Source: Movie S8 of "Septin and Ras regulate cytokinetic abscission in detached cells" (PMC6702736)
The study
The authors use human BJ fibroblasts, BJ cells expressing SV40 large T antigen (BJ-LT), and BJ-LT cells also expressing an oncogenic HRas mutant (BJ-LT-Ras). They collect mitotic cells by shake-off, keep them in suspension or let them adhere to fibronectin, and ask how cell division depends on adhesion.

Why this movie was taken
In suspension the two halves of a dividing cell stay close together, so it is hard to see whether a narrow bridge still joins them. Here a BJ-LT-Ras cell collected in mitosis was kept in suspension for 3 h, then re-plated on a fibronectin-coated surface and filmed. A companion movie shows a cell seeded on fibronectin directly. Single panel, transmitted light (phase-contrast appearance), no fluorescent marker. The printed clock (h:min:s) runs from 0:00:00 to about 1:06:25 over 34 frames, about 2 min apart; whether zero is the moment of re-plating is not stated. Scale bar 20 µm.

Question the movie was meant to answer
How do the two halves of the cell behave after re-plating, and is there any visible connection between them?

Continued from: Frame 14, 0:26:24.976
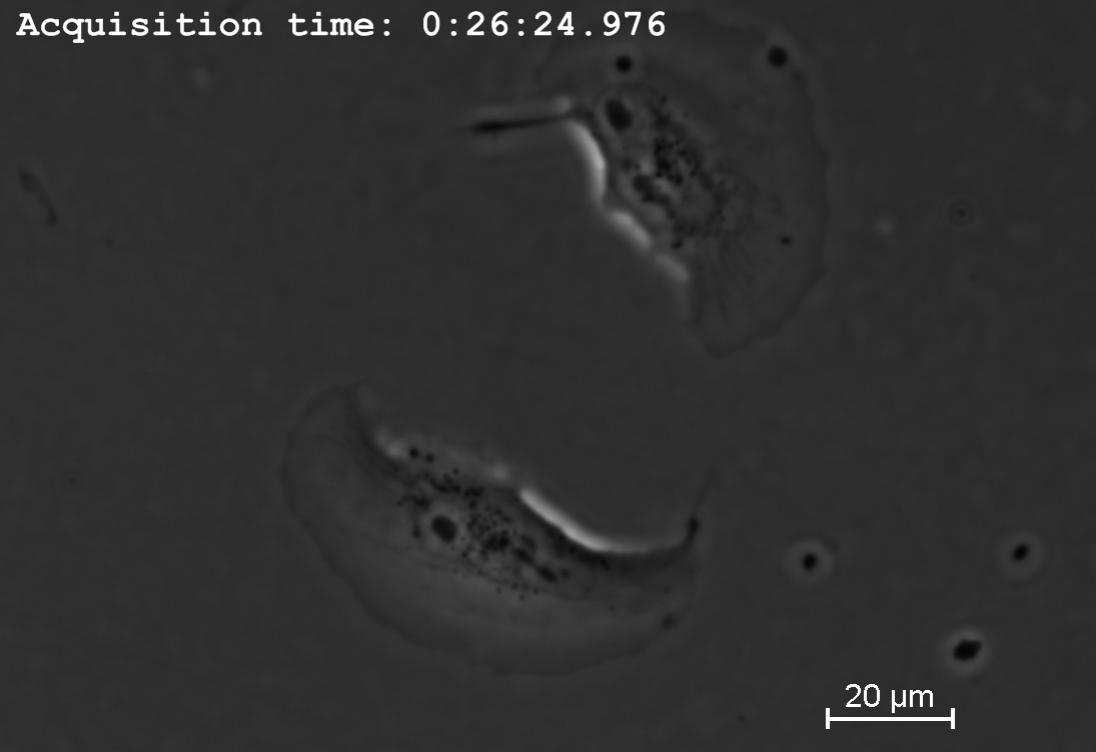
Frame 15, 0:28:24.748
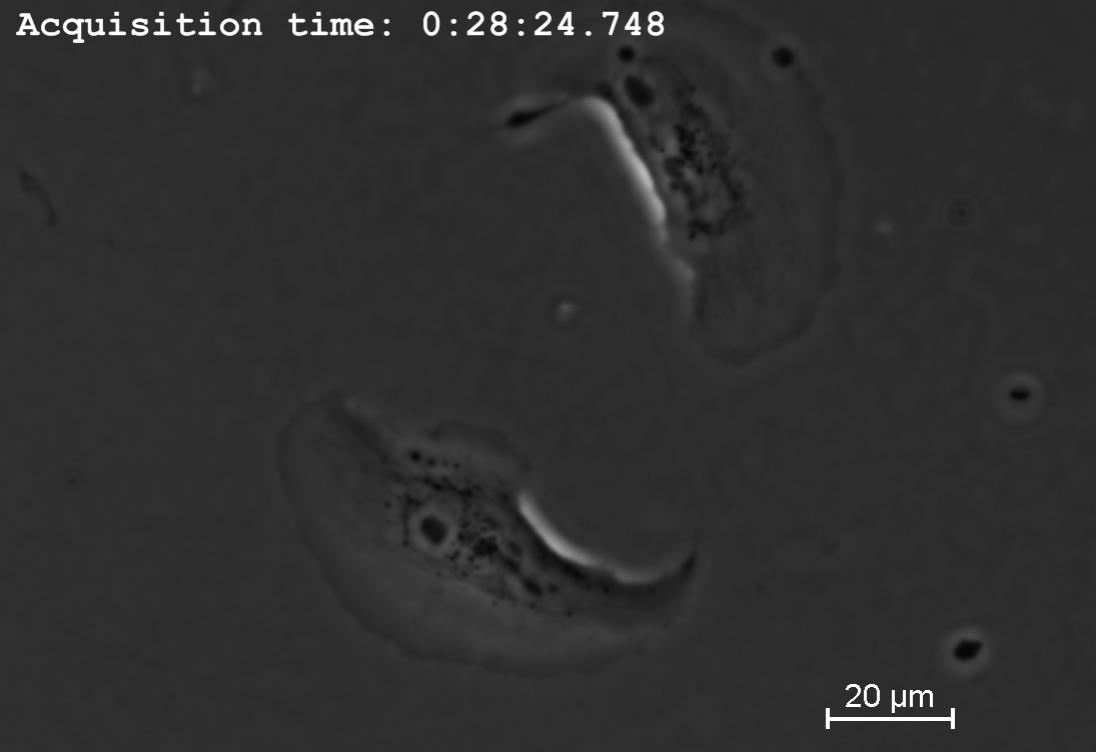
The lower cell has started protruding into the space its sister vacated, while both cells keep withdrawing their rears. Beside its nucleus, the inner margin that had just lost its bright, steep rim now puts out a thin lamella about 5 µm deep. This supports local relaxation of contractility, probably followed by Rac-driven actin assembly. The neighbouring stretch stays steep and retreats up to 5 µm, and the knob draws in about 6 µm into a tapered corner, still trailing a faint fibre. With its nucleolus-like body shifting 1–2 µm away from that corner, this cell may be making the corner its new rear.

The upper cell's scalloped inner margin straightens and retreats 5–6 µm along much of its length, as expected if pinning adhesions released under cortical tension. Its tail tip and nucleolus-like body each move about 5 µm, and the tip rounds into a thicker knob.

No strand joins the sisters; the new blurred speck between them is probably debris rather than a midbody remnant.

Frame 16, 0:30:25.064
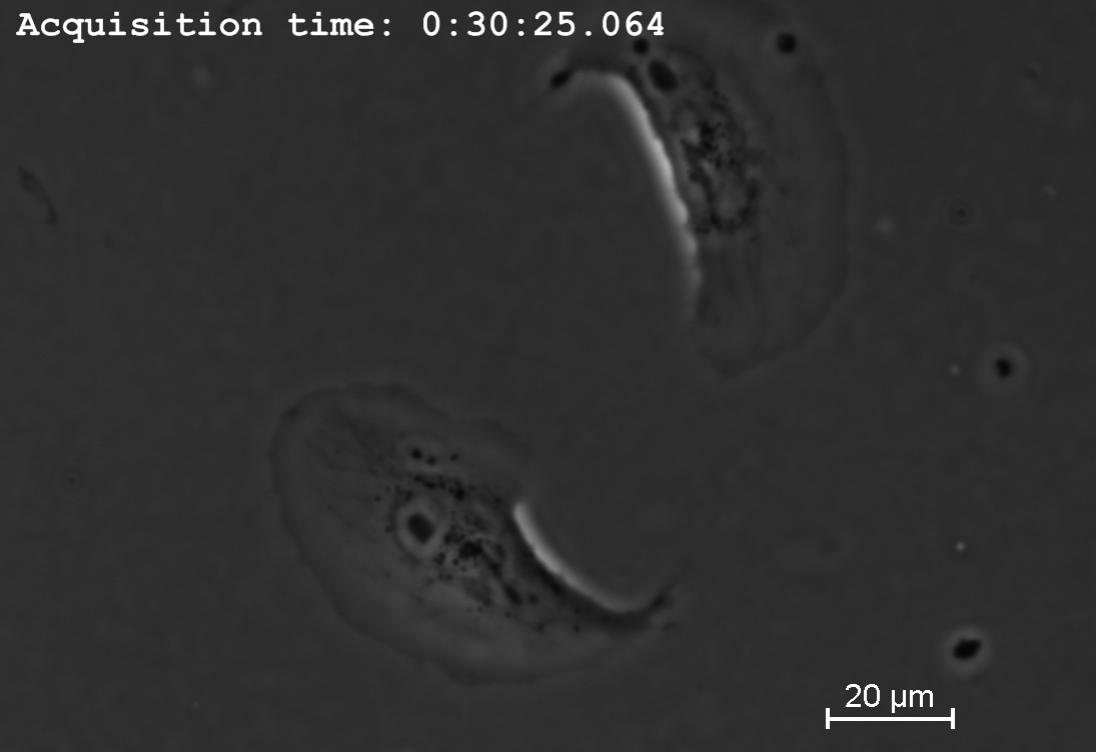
Both cells are shortening their trailing ends, and the lower one is consolidating a new front directly opposite its shrinking rear. Its young lamella has joined the older one: the indented, dark-edged stretch between them has filled by about 7 µm, giving one broad, smooth fan around the nuclear end. Rac-driven actin assembly has probably spread along this edge as its contractility fell. The opposite corner draws in about 7–8 µm, still trailing a faint fibre, and the nucleolus-like body shifts 2 µm toward the fan. This strengthens the idea that the corner is becoming the rear.

The upper cell's tail collapses. Its tip advances nearly 10 µm while the nucleolus-like body moves 4–5 µm, so the tail shortens by more than half, as expected if its last strong adhesions failed under actomyosin tension. The inner margin retreats 3–4 µm beside the cell body but barely at its far end, while the outer front gains 1–2 µm.

No strand joins the sisters, and the speck between them has gone, consistent with drifting debris.

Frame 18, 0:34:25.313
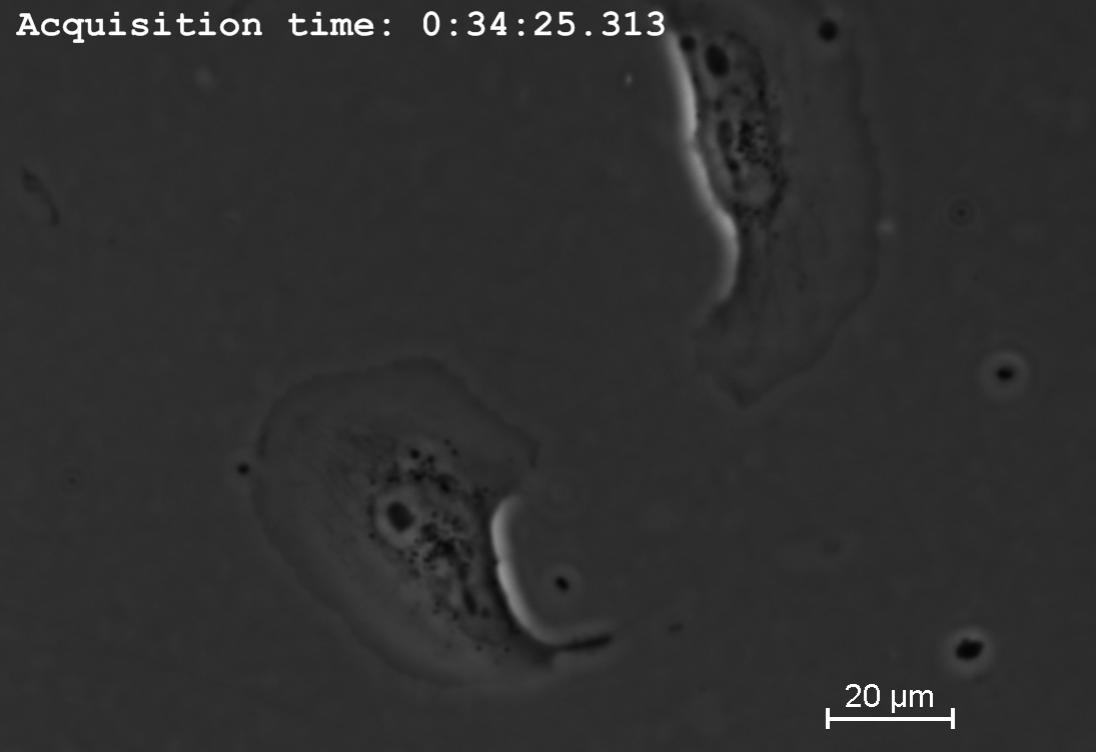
The sisters are now two polarised, migrating cells, each with a front that gains ground as its contractile rear withdraws. In the lower cell, the fan at the nuclear end advances about 4–6 µm along its top and straightens toward a sharp corner. The nucleolus-like body follows by about 4 µm at a steady rate. The opposite corner narrows into a slender tail whose tip retreats about 11 µm, faster in the second two minutes, as expected if its last adhesions yield under actomyosin tension. This supports the earlier reading of that corner as the rear.

The upper cell's body moves about 9 µm over four minutes, while its outer front gains about 4–5 µm. Its inner margin retreats up to 7 µm, yet the far end stays in place and a thin lamella extends beyond the steep rim there, so contractility and protrusion are probably split along one edge. Its tail is no longer visible, whether absorbed or out of view.

No strand joins the sisters. The particle newly seen beside the lower cell is probably debris.

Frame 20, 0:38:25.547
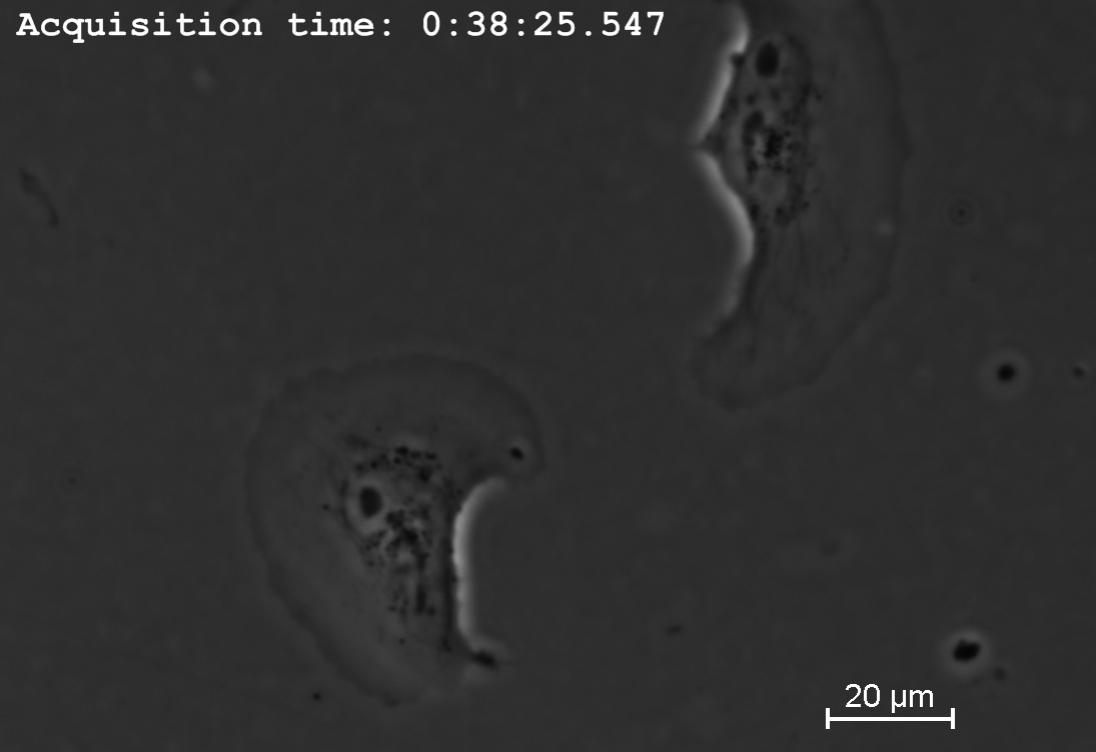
Both sisters keep crawling apart, each driven by rear contraction that meets different adhesive resistance. In the lower cell, the tail tip retracts about 18 µm at a steady pace while the tail itself shortens by about half. Its tip adhesions are probably yielding continuously to actomyosin tension. The inner margin follows by about 6 µm and the nucleolus-like body by 5 µm.

The lower cell's fan at the nuclear end rounds off its sharp corner but gains little, whereas the outer edge nearer the tail advances about 4–5 µm. The cell is therefore becoming a crescent led by its whole convex edge, so my earlier single axis from tail to fan was too simple.

In the upper cell, one point of the inner margin stays fixed while the flanks retreat about 3–7 µm, drawing it into a sharp cusp. A persistent rear adhesion probably pins it there, yet the nucleolus-like body still moves 8 µm and the front 5 µm.

No strand joins the sisters. The speck over the lower cell's fan is probably the drifting particle.

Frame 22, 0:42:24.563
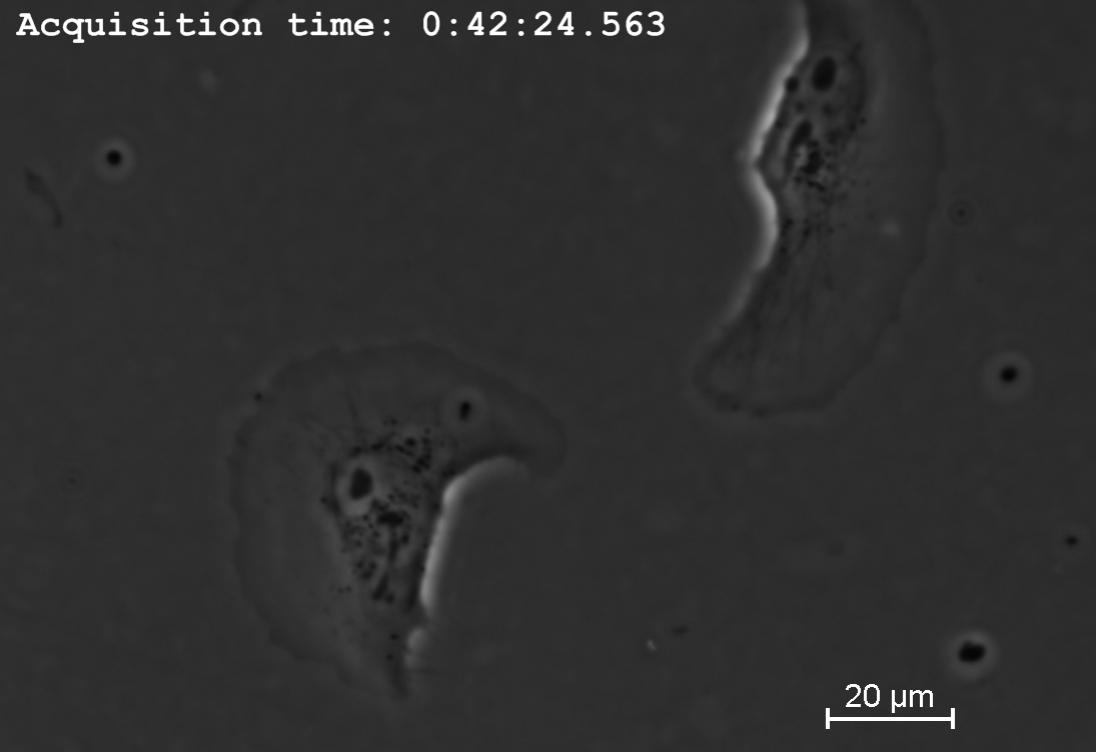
The cusp's adhesions are giving way, so the upper cell's rear is now travelling with its body. The cusp shifts about 3 µm and then nearly 6 µm in successive two-minute steps and becomes blunter, while the nucleolus-like body moves steadily, 9 µm in all. The grip therefore probably slipped or turned over under actomyosin tension, rather than holding as it did before. The outer front gains about 5 µm, but the lobe nearest the sister barely moves. Fine lines now running along that lobe may be actin bundles.

The lower cell absorbs its knobbed tail within two minutes, then pulls the adjoining corner into a new dark point. Rear retraction has thus moved on to the next anchored stretch. The fan's tip extends about 4 µm toward the sister, so the nearest edges approach by 3–4 µm although the cell bodies still part. No strand joins them.

The particle over the fan moved about 11 µm inward, then stopped; it may be stuck to the cell surface rather than drifting freely.

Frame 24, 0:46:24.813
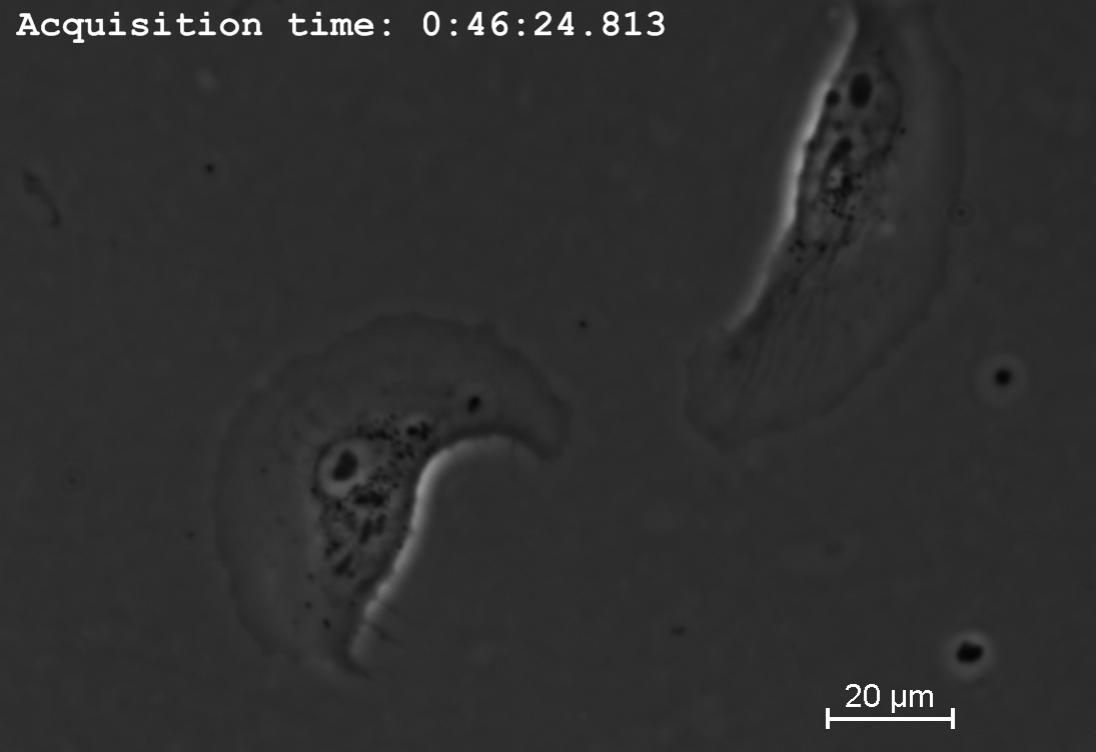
The upper cell has lost the last focus of its rear anchorage. Its cusp largely flattens in the first two minutes and then disappears into a smooth, taut margin, with that part of the rear moving about 7 µm. The nucleolus-like body moves only 6–7 µm, against 9 µm before, so this anchorage was probably not the main brake. Meanwhile the lobe nearest the sister, previously almost stalled, extends about 5 µm along the cell's long axis. The parallel lines inside it are clearer, perhaps actin bundles aligning with tension.

The lower cell keeps leading with its convex edge, which gains 2–5 µm, while its tail tip withdraws about 7 µm. Short fine fibres now trail from the margin beside that tail, where no sister lies, again favouring retraction fibres as a common product of detachment. The fan's tip sharpens to a dark point as its concave underside retracts about 3 µm, probably because adhesions pin that corner.

The facing lobes approach to about 19 µm, although the cell bodies still part; no strand joins them.

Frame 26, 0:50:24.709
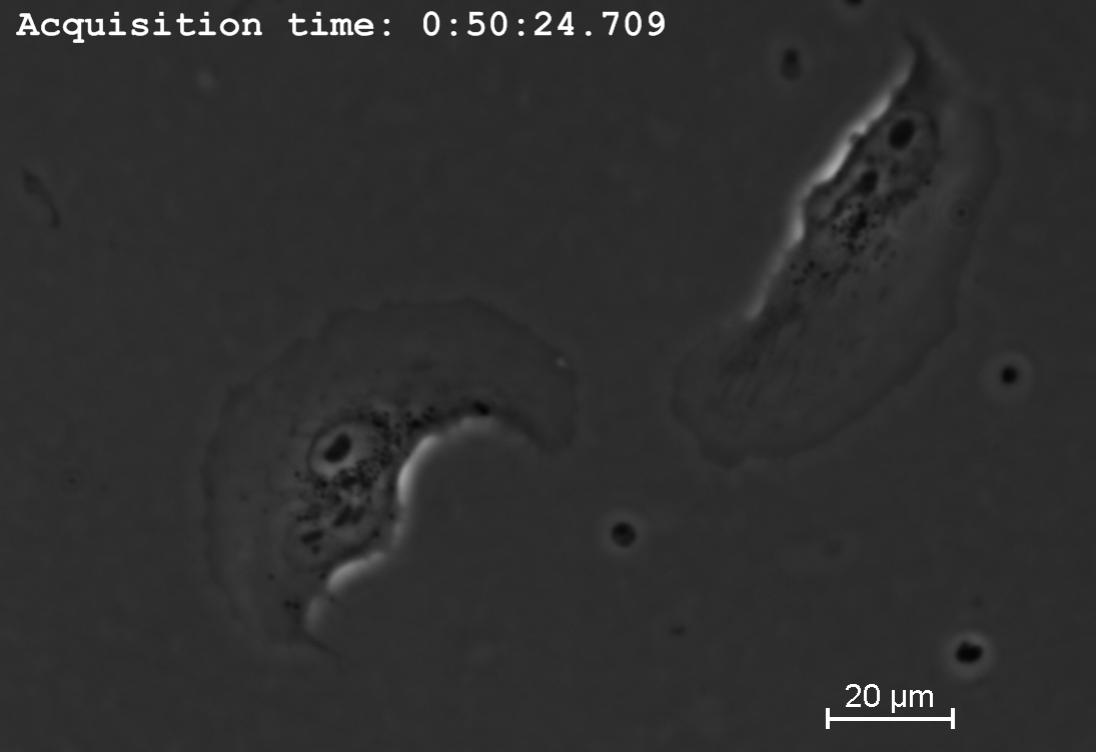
The upper cell is now reorienting rather than simply leaving its sister. Its far end narrows to a point as the rear beside the nucleus pulls in about 7 µm, while the middle of the inner margin moves only about 1 µm, so the cell swings around this better-anchored region. The nucleolus-like body shifts about 3 µm, then 7 µm, a surge that would fit release of far-end adhesions under actomyosin tension. New scallops in the rear probably mark the remaining grips. The outer front keeps pace in part, gaining 3–5 µm.

The lower cell's tail and adjoining margin retreat about 6–7 µm, and the margin buckles into two concave arcs around a retained point. Its fan loses the dark tip and becomes blunt, so that corner's pinning was probably temporary. The particle stays almost still over the substrate as the rear margin reaches it.

The facing lobes close to about 15 µm while the nucleolus-like bodies part by only about 1 µm: both cells still move, but scarcely apart. No strand joins them.

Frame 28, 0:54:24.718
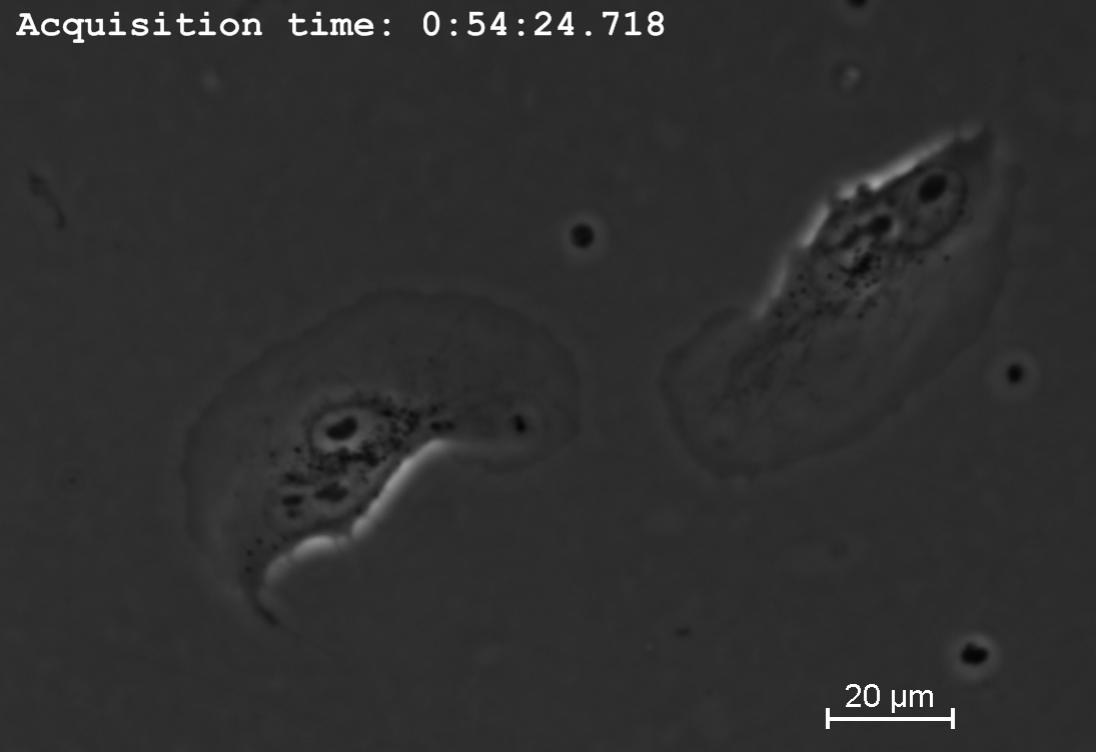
The upper cell's far end is now collapsing inward, and this swings the whole cell around its better-anchored inner margin. The tip draws in about 18 µm at an even pace and the nucleolus-like body shifts about 10 µm. The rear's boundary with the near lobe hardly moves, so the far-end adhesions are probably failing continuously under actomyosin tension. The lobe nearest the sister gains about 2 µm, and its parallel lines look less ordered, so any actin alignment there may have been temporary.

The lower cell repeats its earlier switch from contraction to protrusion: the concave underside of its fan loses its steep rim and extends a thin lamella about 7 µm deep, probably through local relaxation and actin assembly. Its tail still retracts about 9 µm, while the outer edge advances about 3 µm. The particle that had stayed nearly still as the rear margin reached it now shifts about 6 µm outward through the fan, so it is probably carried by the cell, on its surface or taken up, rather than lying free on the substrate.

The facing lobes close to about 13 µm, and the cell bodies no longer part. No strand joins them.

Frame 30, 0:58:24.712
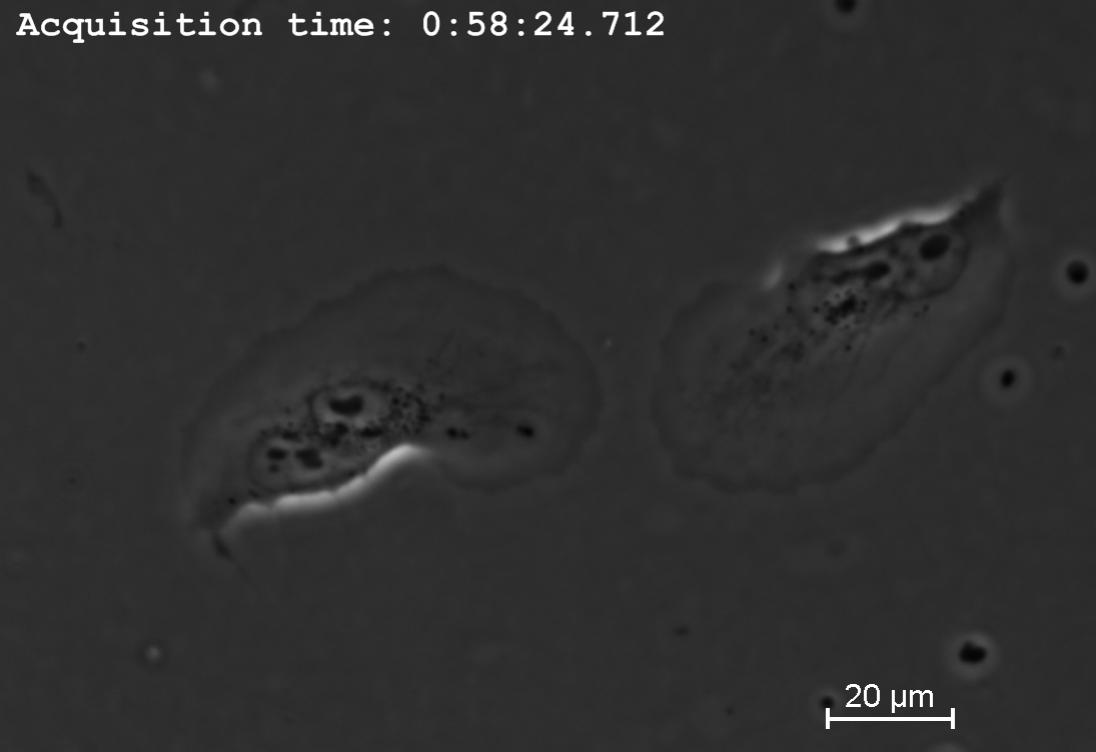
The sisters have switched from parting to approaching: their nucleolus-like bodies come about 5 µm closer, and the facing lobes close from 13 to about 9 µm, nearly all in the first two minutes. With no strand between them, they are probably steering by their own protrusion rather than being pulled together.

In the upper cell, the far tip's withdrawal halves to about 9 µm, matching the nuclear region, so the tip now trails as a short tail. The steep rim loses its end beside the near lobe, where a thin lamella advances roughly 4 µm. Relaxing contractility there, with continuing contraction at the far end, would keep the cell turning.

The lower cell retracts its tail 13 µm at a steady pace, and its rear straightens as the retained point yields, probably through adhesion release. Its fan gains 3–4 µm toward the sister.

Each cell appears to have two nucleus-like outlines, possibly lobed or separate nuclei; without a DNA marker this is unresolved.

